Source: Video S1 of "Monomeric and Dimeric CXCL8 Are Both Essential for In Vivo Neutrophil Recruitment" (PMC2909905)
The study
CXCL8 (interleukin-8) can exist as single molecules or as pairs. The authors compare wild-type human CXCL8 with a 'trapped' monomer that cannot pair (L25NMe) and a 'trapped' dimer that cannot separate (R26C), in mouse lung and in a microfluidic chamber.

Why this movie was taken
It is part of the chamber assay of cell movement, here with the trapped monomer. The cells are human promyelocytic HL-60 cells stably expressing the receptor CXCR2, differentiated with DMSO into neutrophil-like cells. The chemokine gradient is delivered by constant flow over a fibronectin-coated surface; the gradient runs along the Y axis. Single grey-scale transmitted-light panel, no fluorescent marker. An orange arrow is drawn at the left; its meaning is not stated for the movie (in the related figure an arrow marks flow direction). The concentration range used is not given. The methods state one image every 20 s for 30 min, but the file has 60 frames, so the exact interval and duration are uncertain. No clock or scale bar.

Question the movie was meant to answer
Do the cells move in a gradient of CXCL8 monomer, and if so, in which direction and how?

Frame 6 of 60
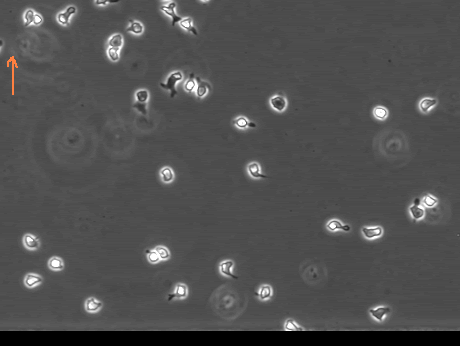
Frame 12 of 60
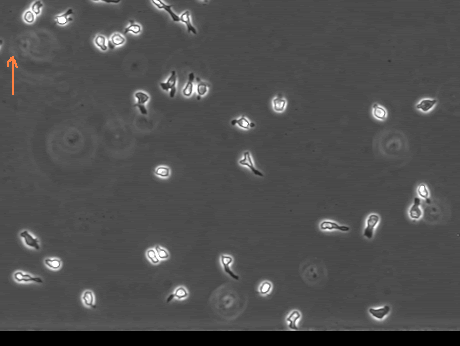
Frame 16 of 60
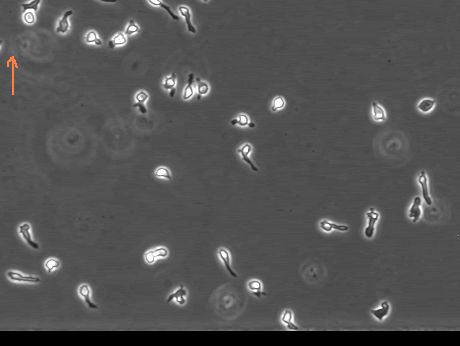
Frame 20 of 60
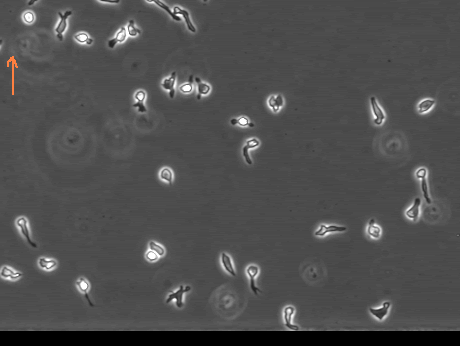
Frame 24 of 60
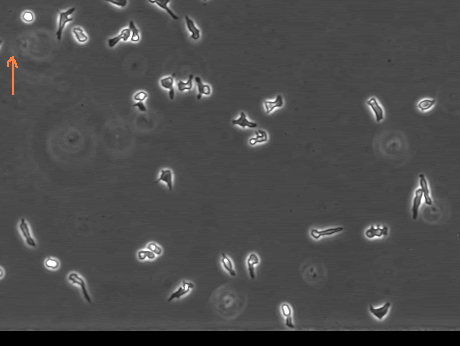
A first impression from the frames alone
Shared oblique heading: fronts arrowward and left, tails behind and right, which might reflect intrinsic cell handedness instead of flow. Seen: many early tails lie behind and to the right of their bodies, and travelling cells gain arrowward and left. My notes count nine cells ending left and two ending right. I kept attributing the leftward part to cross-flow. Known: differentiated HL-60 cells have been reported to polarise with an intrinsic left-right bias relative to the nucleus-centrosome axis. Inference: a chiral cell following a gradient could track it at a consistent angle with no push from flow. A tilted gradient, or advection of ligand along the flow, would look the same. The image orientation (mirrored or not) is not stated.

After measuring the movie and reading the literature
Gradient-climbing cells also head left, probably with flow
In one movie, neutrophil-like cells moving toward a chemical attractant also headed left (17 left, 4 right of 36), the direction the paper draws for fluid flow, so a flow effect is likelier than built-in handedness, although no test in this movie can separate them.

First, what is missing: flow was never reversed or stopped, the gradient was not imaged, and no polarity marker or mirror state is given. The cause of the slant therefore cannot be tested in this movie.

What is seen: neutrophil-like cells in the CXCL8 monomer movie gain ground toward the arrow and to the left. Of 36 linked track chains, 17 ended left, 4 right and 15 neither (p = 0.007); 13 went up-left and 1 up-right. Fragment tracks head at 124 degrees (110-138), with straight up at 90. A static region shifts by less than a pixel. Tails in frames 6-22 are parallel, 40 of 46 measurements pointing down-right, but from about eight cells. That order is brief: alignment falls from 0.89 to 0.30 to 0.15.

Flow-biased crawling is the best-supported cause, at about 60%. Figure 7 draws flow to the left across the gradient. By eye its tracks reach further left than right in 12 of 12 panels, including 4 of 4 where gradient response is about zero or negative. Handed gradient tracking should lose its lean there. Smears of floating objects confirm that flow is horizontal, though not its sign; the sign is inferred from Figure 7, whose gradient arrow is inverted relative to the movie arrow.

Several results go against a simple flow push. Left motion grows with upward progress (slope -0.41, -0.60 to -0.15), the drift at zero climb is not resolved, and 15 non-climbing chains split 4 left, 3 right. Down-moving segments tend right, though not significantly, while segments with little climb drift left. Flow could bias only the motile cells, but a tilted gradient (about 25%) or handed tracking (about 5%) would give the same scaling. Turning is balanced, 46 anticlockwise and 51 clockwise, a coarse test that cannot exclude a fixed offset angle. The dimer movie does not resolve a bias: 5 of 8 left, 3 right.

The ingredients are known. A review states that shear moves neutrophils along the channel, across the chemotaxis direction; another describes downstream neutrophils and rear-anchored downstream crawlers. Leftward HL60 migration without cues is also reported. The source plots the slanted tracks, and the passages read do not discuss them. The shared heading is real in this one movie; the handedness reading is not supported, and the finding is probably an ordinary property of flow chambers.

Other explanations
1. Tilted gradient or ligand carried along flow (about 25%). For: sideways motion scales with climbing, 13 up-left against 1 up-right, non-climbers unbiased, early tails on one axis. Against: leftward reach in 4 of 4 Fig 7 panels without gradient tracking. Needed test, a dye map, does not exist. 2. Intrinsic handed gradient tracking (about 5%). For: the same scaling with climbing and reported leftward HL60 migration. Against: Fig 7 lean without gradient tracking; balanced turning, 46 CCW and 51 CW of 114, mean +5.6 +/- 8.0 deg (dimer 25 and 23 of 55), a coarse test that would miss a weak bias or a fixed offset angle. If Fig 7 is a vertical flip, printed handedness is reversed. 3. Passive drag alone (about 5%): not supported by the 15 non-climbers, 4 left and 3 right, although firmly stuck cells might not move anyway. 4. Chance, contacts or tracking errors (about 5%): p = 0.007, but one movie and linked fragments. 5. Stage drift: rejected.

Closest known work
PMC7158383 (opened) is nearest: in flow-based devices shear moves neutrophils along the channel, perpendicular to chemotaxis. Same geometry and effect; no CXCL8 variants. PMC10651737 (opened): neutrophils move downstream on ICAM-1 at 8 dyn/cm2, and downstream-crawling leukocytes are front-detached and rear-adhered. Similar direction and posture; different surface and shear, no crossed gradient. PMC5104503 (opened): leftward-biased HL60 migration without spatial cues; no flow or gradient. PMC3444504 (opened): flow gradient device, other cells. PMC2856662, PMC3158102, PMC6527183 (opened): no comparable flow test found in passages. Two papers recalled from memory were not in the collection. Left as new: only the transient parallel tails of about 8 cells and the scaling of left motion with climbing, neither established as a mechanism.

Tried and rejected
Stage drift. Turning bias: none found. Passive drag on every cell: not supported, 4 left and 3 right of 15 non-climbers, which narrowed my first reading. Flow sign from smears: only the axis is readable. Digitising Fig 7: the file is not in the sandbox, so read by eye. Dimer tails: 9 measurements only, too few.

